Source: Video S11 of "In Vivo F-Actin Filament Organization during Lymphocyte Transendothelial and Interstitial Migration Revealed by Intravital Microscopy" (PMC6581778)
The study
The authors use confocal intravital microscopy of the inguinal lymph node in living mice to film lymphocytes leaving high endothelial venules and moving through the tissue beyond, and to follow where their F-actin is.

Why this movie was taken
It is part of the analysis of cell shape and path during migration in the lymph node interstitium. Lymphocytes expressing LifeAct-GFP (binds F-actin) were transferred into a host mouse; cells that had left the vessels and moved away from them were chosen. One untreated cell is shown from the top. The grey object is not raw fluorescence: it is a 3D surface computed in Imaris from the LifeAct-GFP signal, approximating the cell's outline. The thin line is the cell's track, coloured by time (violet/blue early, red late; colour bar lower right). Vessels and other cells are not displayed. Original images were taken every 15 s for about 10 min; the printed clock runs from 0:00:32 to 0:10:36. Scale bar 3 µm.

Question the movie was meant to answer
How does the cell's shape change as it migrates, and how does that relate to the direction of its path?

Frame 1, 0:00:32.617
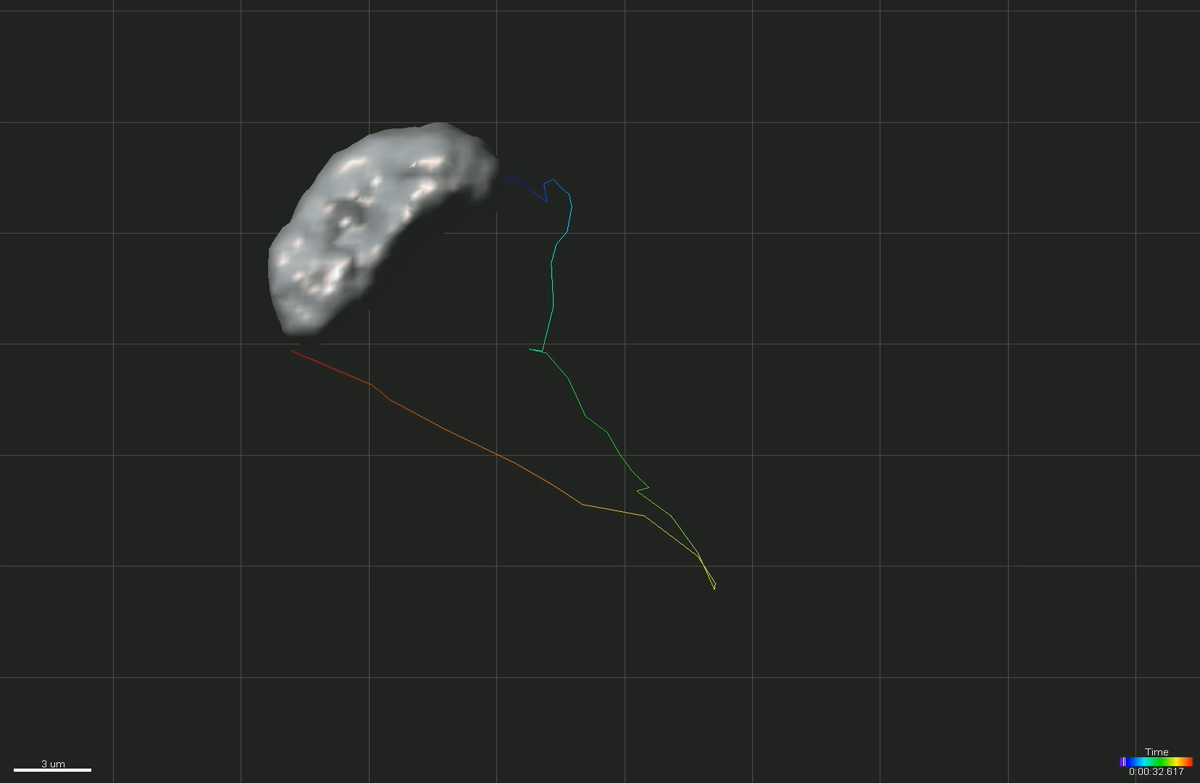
This is a lymphocyte crawling through the lymph node interstitium after leaving a high endothelial venule. Work elsewhere shows that such cells move in an amoeboid way: actin polymerises at the front and pushes out protrusions, while myosin II contracts the cortex and pulls the rear (uropod) forward. Integrins are largely dispensable for this, and losing CCR7 or its ligands CCL19 and CCL21 slows T cells in lymph nodes only by about a fifth to a third [PMC4865483]. The reticular-cell network and crowded neighbours offer guidance, though none of these is shown here. LifeAct-GFP marks F-actin, so the computed surface follows the actin-rich cortex and could miss actin-poor parts of the cell. The movie tests whether elongation, rounding and bending accompany straight runs and turns.

At about half a minute, the cell is already elongated, roughly 11 µm long and 5 µm wide, so it is deformed rather than resting and round. It looks bent like a bean, but its inner flank is rendered in near-black shade; with that included the bend is slight, so it is weak evidence for squeezing or turning. The early path emerges beside one narrowed end, suggesting that this end will lead, but one frame cannot establish polarity. The pre-drawn track reveals what is coming: a kinked outward course, a sharp reversal in the later part of the recording, then a straighter return on a different line.

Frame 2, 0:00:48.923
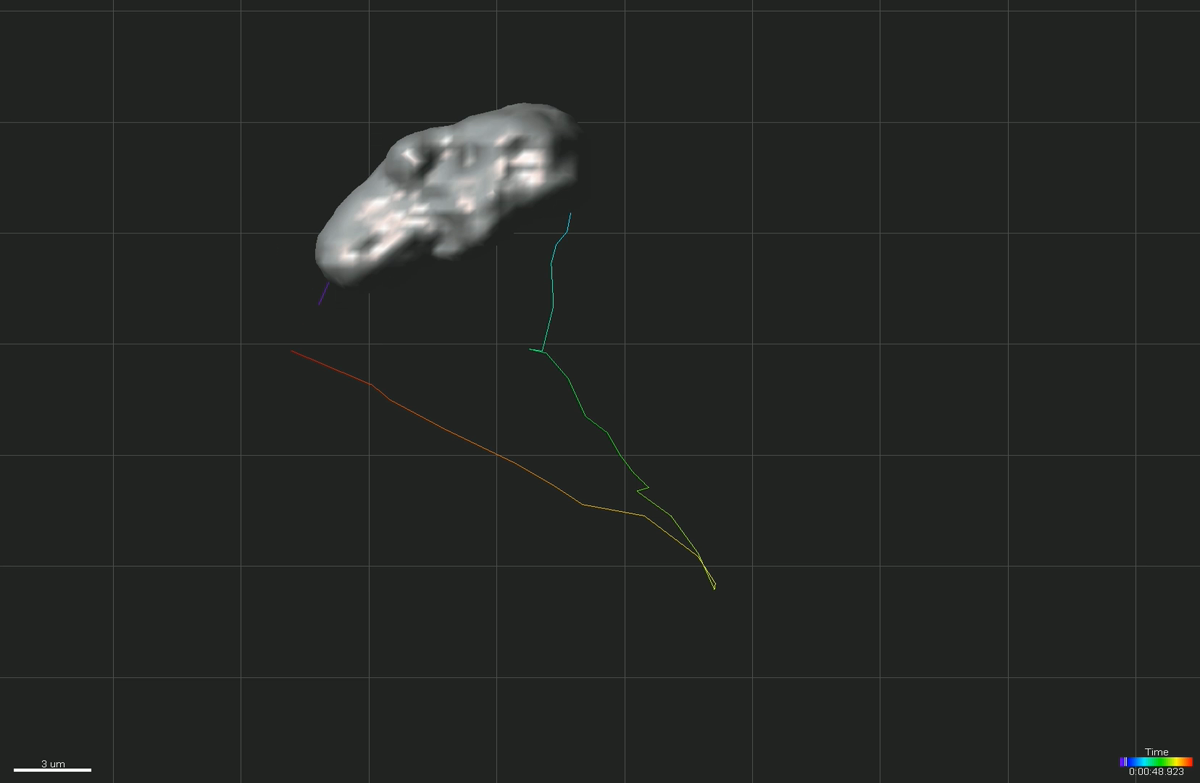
The lymphocyte is now crawling with clear polarity. The end beside the early track has advanced about 3.5 µm in 16 s, and the opposite end has followed by a little over 2 µm, uncovering the start of the track behind it. This supports the earlier guess about which end leads. That start lies about 4 µm behind where the cell body was in the first frame, so the cell was probably already heading this way. The speed, roughly 12 µm/min, is typical of T cells in the lymph node paracortex, which average more than 10 µm/min [PMC4865483].

Because the rear keeps up with much of the front's advance, the cell moves forward with only slight lengthening, to nearly 12 µm. Actin-driven extension and myosin-driven retraction are probably well coupled, though neither is measured directly. The cell is a little straighter than before and its leading end is blunter, which would fit a cell simply stretching along its run. The track ahead bends away from the cell's present long axis, so a turn is coming.

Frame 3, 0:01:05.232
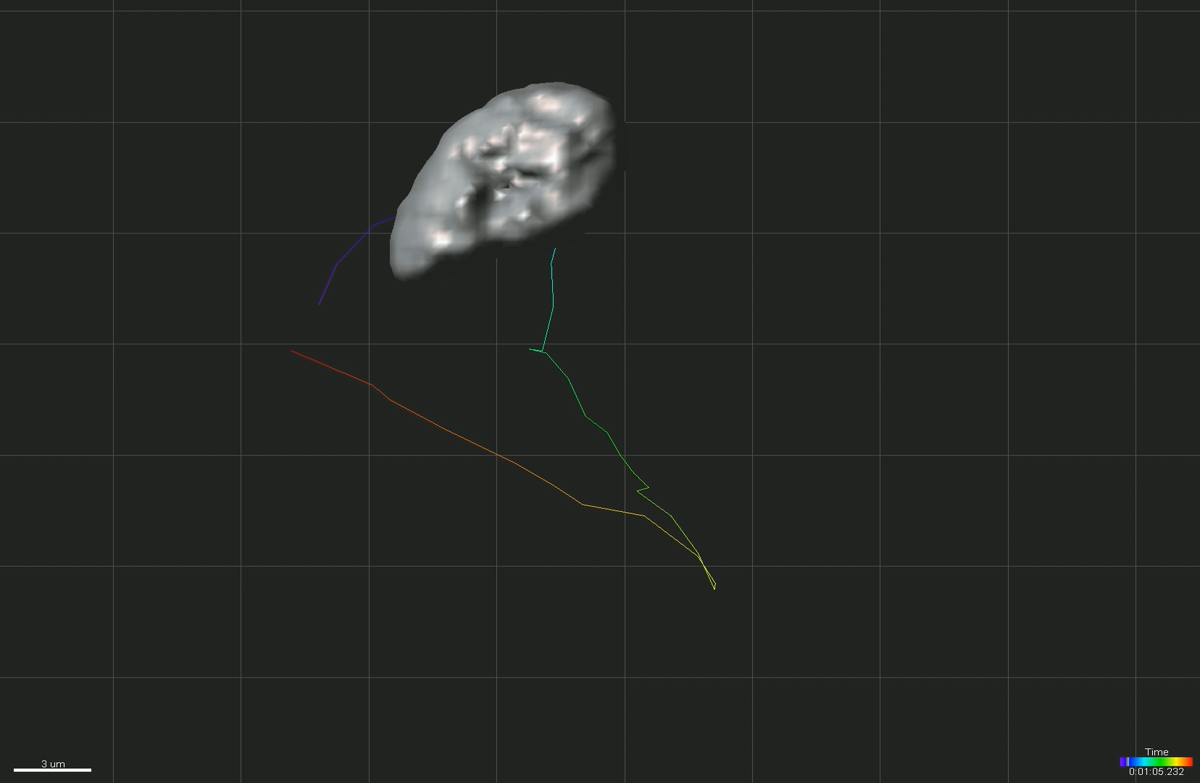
The lymphocyte is pulling in its rear faster than its front advances, so it is changing from an elongated form to a teardrop. The tapered rear moves forward by almost 3 µm in 16 s while the leading edge gains only about 1.5 µm. The cell shortens slightly, to about 11 µm, its front half widens to about 6.5 µm, and the cell body slows to roughly 8 µm/min. Extension and retraction are therefore no longer as evenly matched as in the previous interval.

The broad front and narrow, uropod-like tail make the polarity clearer. Actomyosin contraction at the rear probably drives cell contents forward, while the front spreads or meets resistance from unseen neighbours. The front broadens on both flanks, somewhat more on the side where the path will bend, and it now covers more of the coming track. This fits an early stage of turning, perhaps a search for a new opening, but the cell body is still moving along its old heading.

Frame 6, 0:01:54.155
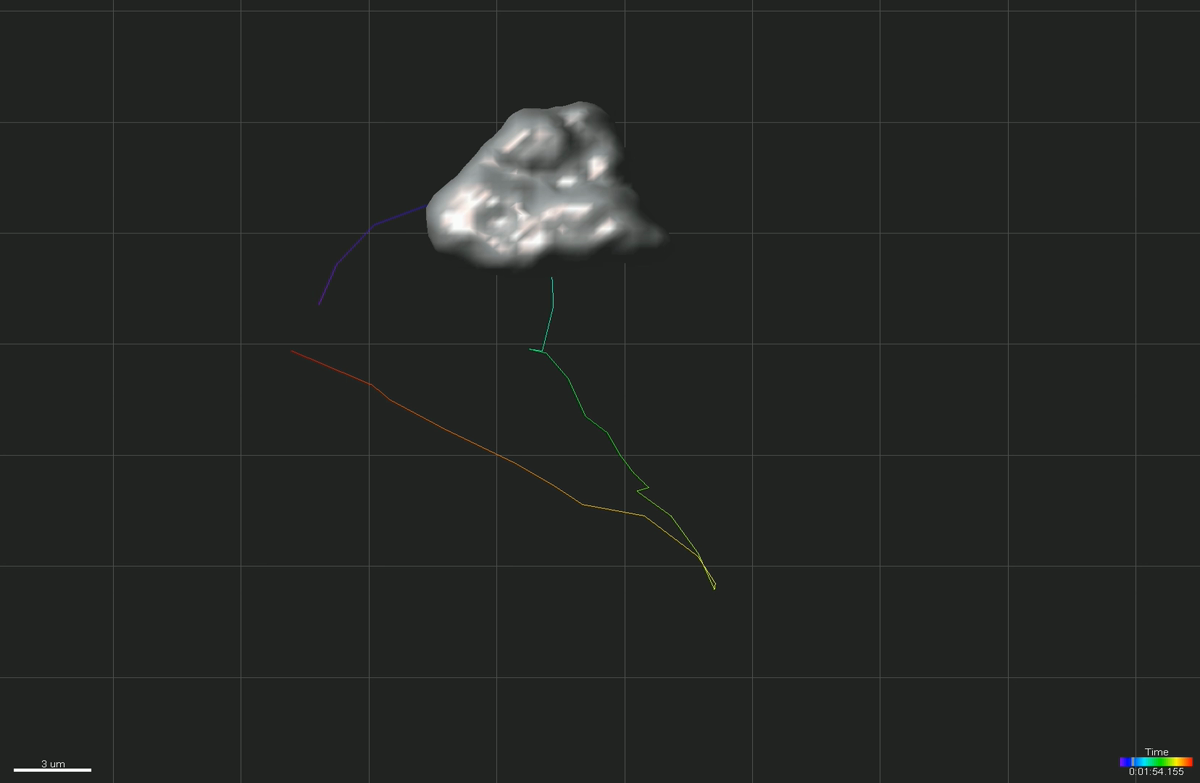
The lymphocyte has nearly stalled and is reorganising its front, as expected if it is preparing to turn. Its rear tucks in by about 1 µm early in the interval and then barely moves, so the narrow tail becomes a blunt end. The old leading edge stops advancing and even draws back slightly. The cell body shifts only about 1.5 µm in 49 s, under 2 µm/min and far slower than the earlier run, while the cell becomes more compact.

By the end, a pointed protrusion extends from the flank facing the coming turn, separated by a notch from the old front lobe. A smaller bulge had appeared near there and became indistinct before this larger one formed. In other amoeboid cells, rival actin-driven protrusions can compete until one becomes the new front [PMC7265309], and that may be happening here. The protrusion points well to one side of the upcoming path, however, so it may be exploratory. An unseen obstacle could have caused the stall.

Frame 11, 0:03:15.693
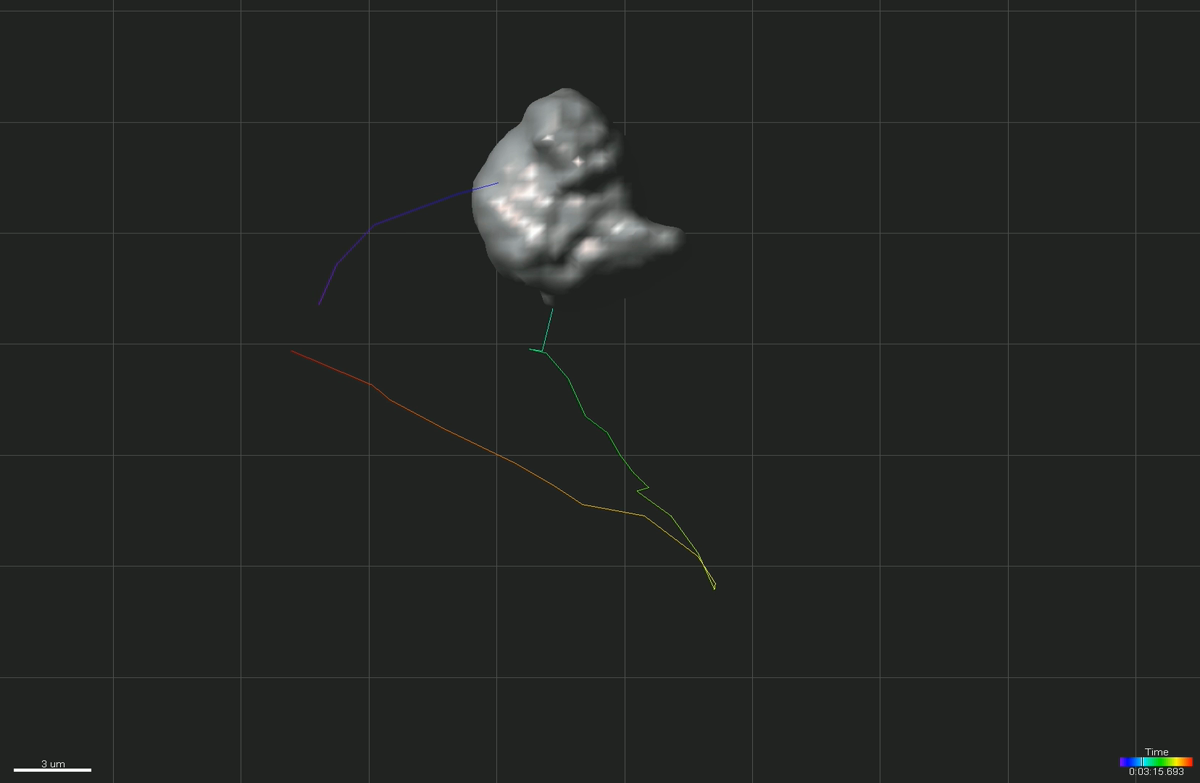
The lymphocyte stays almost in place for another 82 s while testing several directions, and only near the end does it begin to extend toward its coming path. The cell body shifts by only about 1 µm, although its outline is remodelled continually. First, a narrow lobe grows nearly 2 µm from the side facing away from the upcoming track, broadens, and is partly withdrawn. The former rear retracts by a similar amount, mostly in the first half-minute, and rounds off.

The pointed flank protrusion persists throughout: it lengthens and shortens by less than 1 µm, lies in deep shade for a time, and ends slightly longer than it began. In the last half-minute, the side facing the coming path swells out by about 1.5 µm as a broad, rounded bulge over its whole width. Actin growth probably shifts among competing sites, with contraction withdrawing the losers; dendritic cells at branch points do this, retracting all but one protrusion [PMC7265309]. Crowded neighbours could equally be blocking some attempts. No single front has yet won.

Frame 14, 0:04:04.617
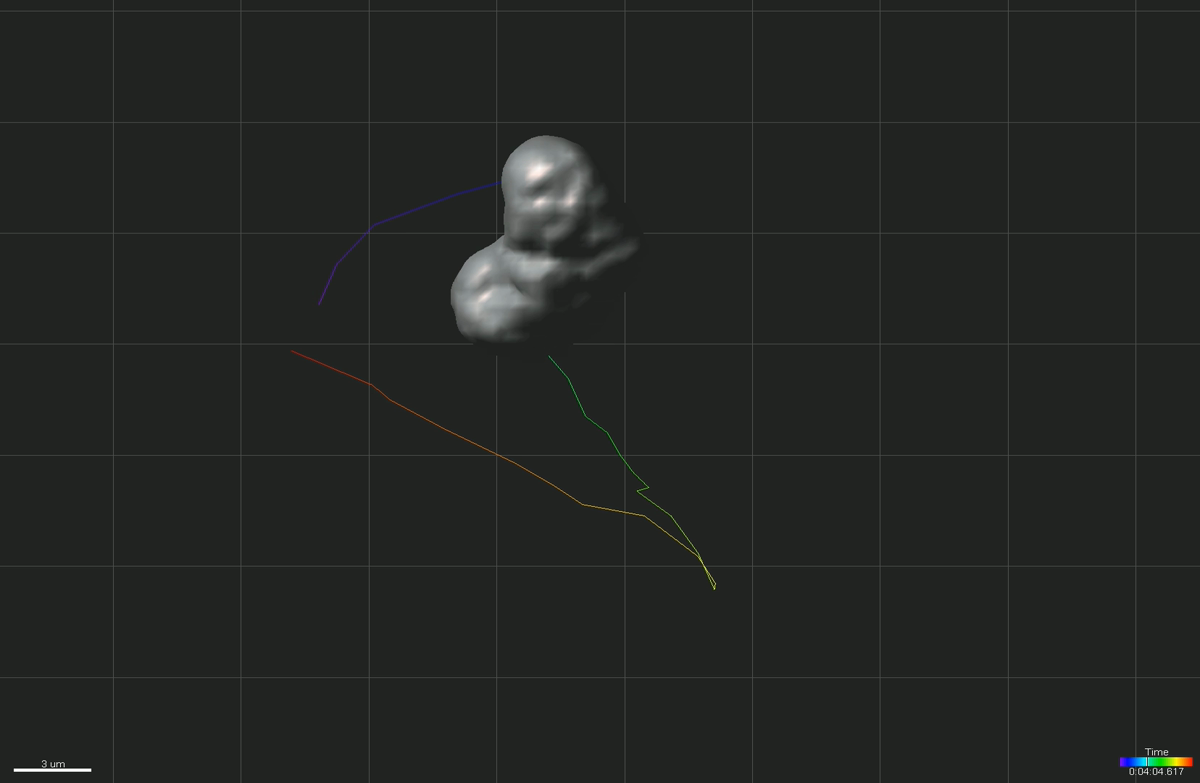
The lymphocyte is now committing to the side facing its coming path, and its competing protrusions are losing ground. The bulge there advances about 1 µm in the first 16 s and about 2 µm overall, and by the end it is the widest part of the cell, about 7 µm across. The opposite end draws in by about 2 µm over the first half-minute and then holds. The pointed flank protrusion shrinks by about 1.5 µm to a narrow ridge. The cell body moves about 2 µm in 49 s, still far slower than the early run.

In the last 16 s, the far part narrows from about 6.5 to under 5 µm while the new front fills out. A notch cuts into one flank where the two meet, but there is no neck, because the shaded opposite flank runs straight past it. Cortical contraction of the far part probably pushes contents into the new front, which actin growth or pressure could be expanding. The notch might mark an unseen neighbour pressing on one side. The new front extends to both sides of the path's line, so the final heading is not settled.

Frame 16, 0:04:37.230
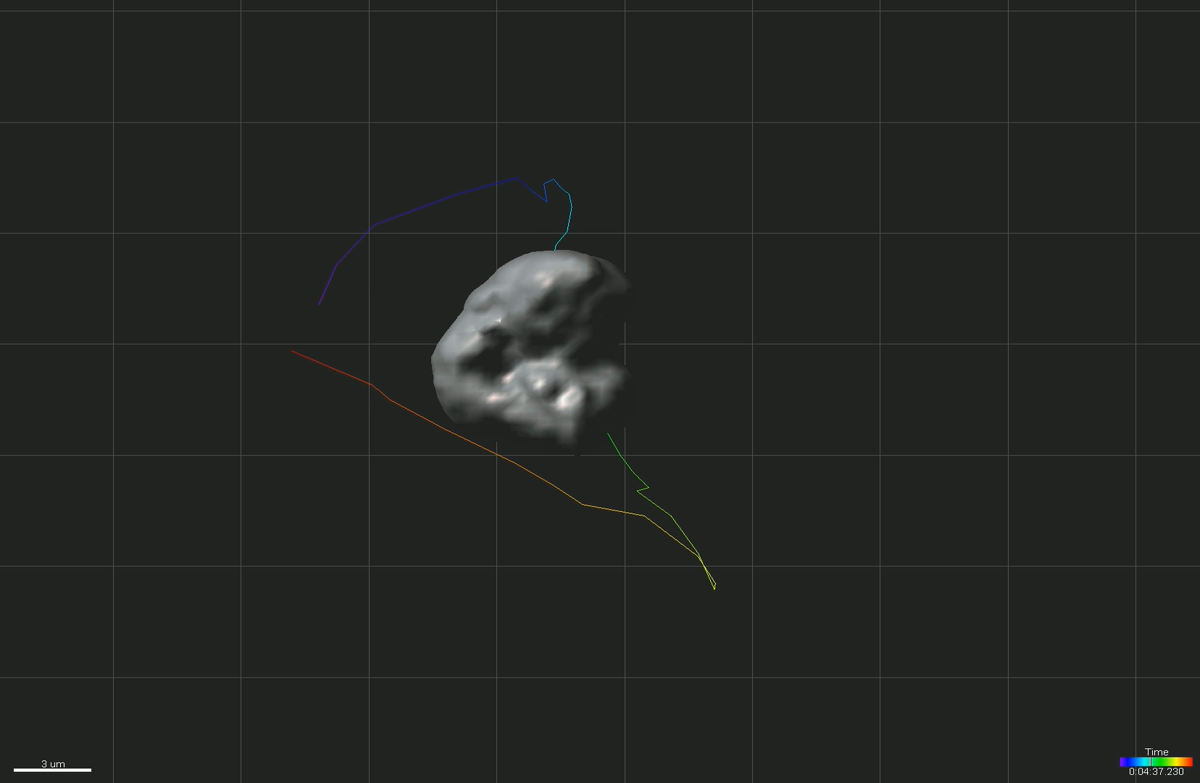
The lymphocyte has emptied its old rear into the new front and resumed moving, so the stall is over for now. The rear retracts by about 3 µm in the first 16 s, nearly twice the front's advance, and the notched cell becomes a compact oval about 8.5 µm long and 6 µm wide. Front and rear then each move about 1.5 µm. The cell body moves nearly 4 µm in 33 s, about 7 µm/min, and ends broad and compact, roughly 8 to 9 µm each way.

Rapid rear retraction probably reflects myosin-driven contraction pushing contents forward, and the later widening fits those contents spreading once the rear slows. Unseen neighbours giving way could also have released the cell, but nothing here shows them. The front is broad and reaches the longer path ahead, with small projections there, so it now faces the coming heading. The surface hollows may be patches of weak F-actin signal rather than real pits.

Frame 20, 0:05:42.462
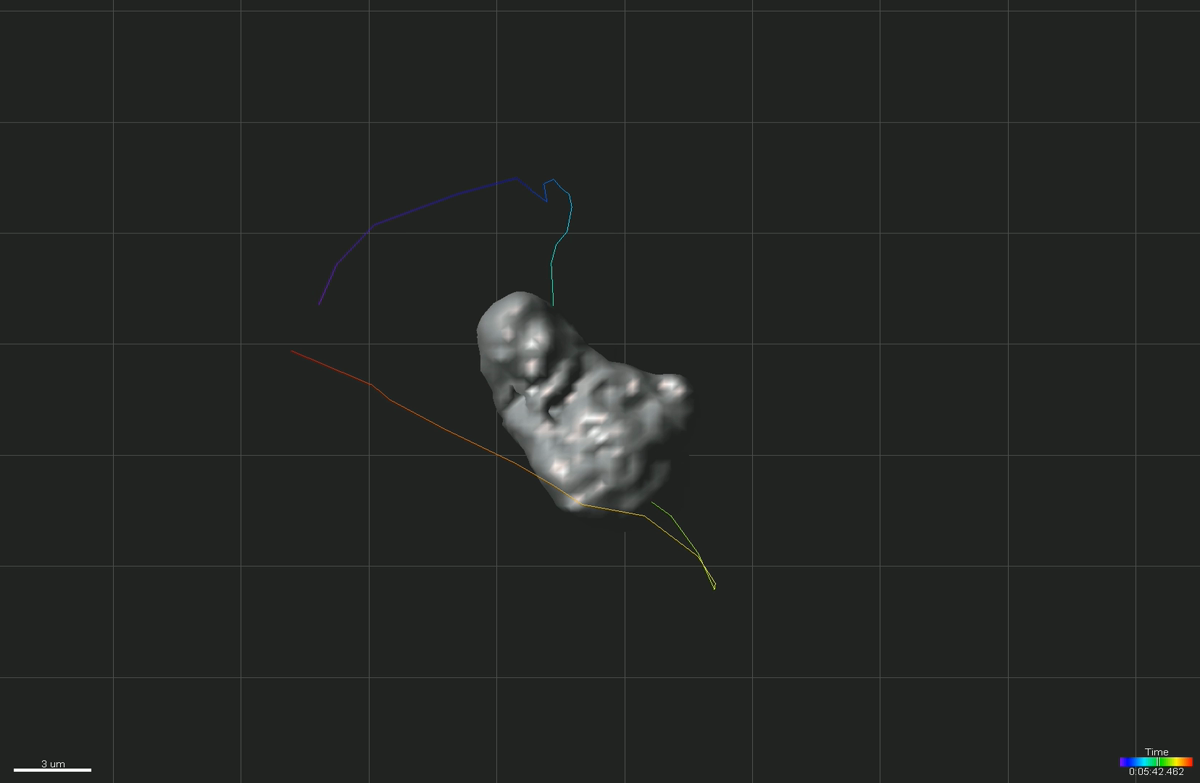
The lymphocyte pauses again for about 33 s, then commits to the path ahead and builds a new front there. During the pause the cell body barely shifts; a corner on the side away from the path pokes out by about 1 µm and is withdrawn within 16 s, another failed attempt.

The cell then stretches from just under 9 to nearly 11 µm along its coming path, because the front advances while the rear barely follows. In the first 16 s a lobe gains about 2 µm and the rear almost none, leaving a shallow neck about 4.5 µm wide behind the lobe. Next the front swells to about 7 µm across while the old rear thins to about 4 µm and moves up only 0.5 µm, so the cell tapers smoothly from front to rear and the neck is gone. The cell body moves at about 5 µm/min. Contraction of the rear probably drives cytoplasm into an actin-rich front, so transfer of contents comes before retraction. The neck lasted too briefly to tell a tissue gap from a contractile ring. A blunt knob on the flank shows that side protrusion continues.

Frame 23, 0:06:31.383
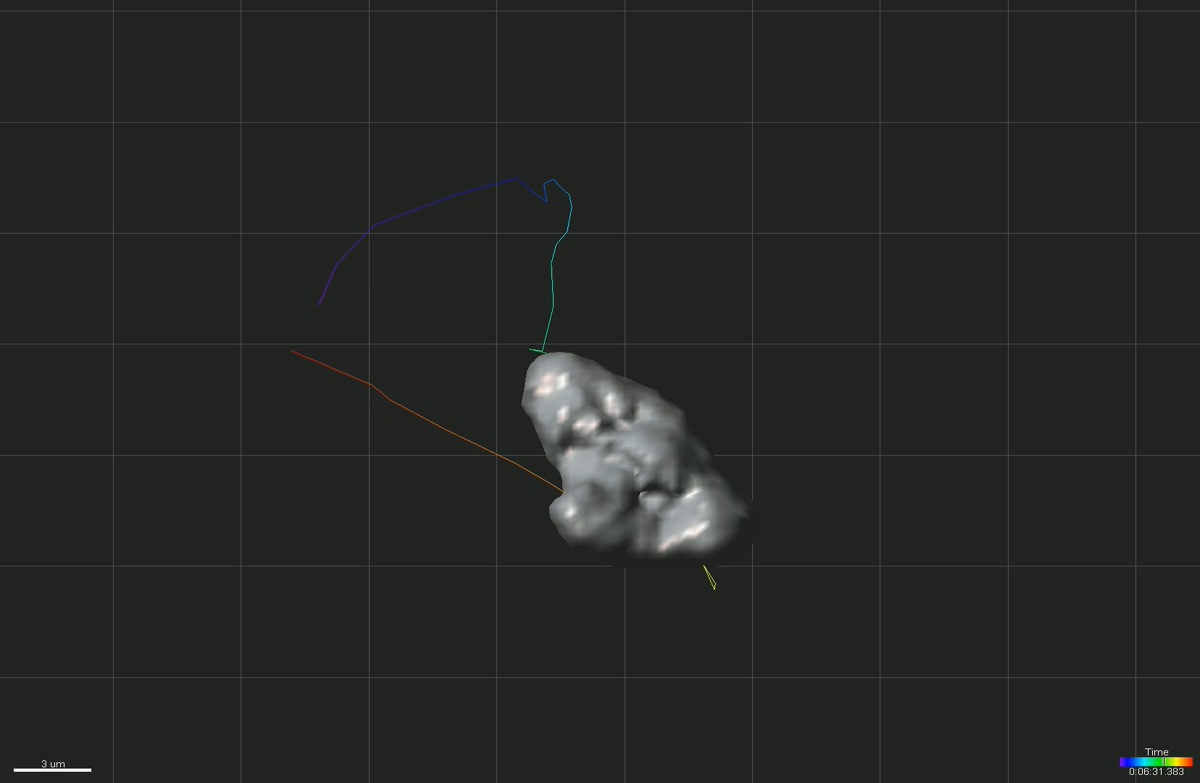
The lymphocyte keeps crawling along its outward path, more slowly than before, and its front is beginning to form two lobes. The cell body moves a little under 3 µm in 49 s, or roughly 3.5 µm/min. In the first 16 s the rear pulls in by a little over 1 µm and widens into the body, so the thin tail is lost. The front then spreads forward and along the path, and the flank knob sinks back into the outline. Front and rear now advance by nearly equal amounts, so the cell holds its length of about 11 µm; contraction at the rear probably still feeds the front.

In the last 16 s the rear narrows while the front broadens to nearly 8 µm. A tip pushes out about 1 µm on the outward side, and a rounded lobe stands out on the flank where the return path emerges. A groove marks the surface between them, but the shaded front edge still runs across, so the front has not separated. The flank lobe may be a rival front or simply a side bulge; the rear has not given up its role.

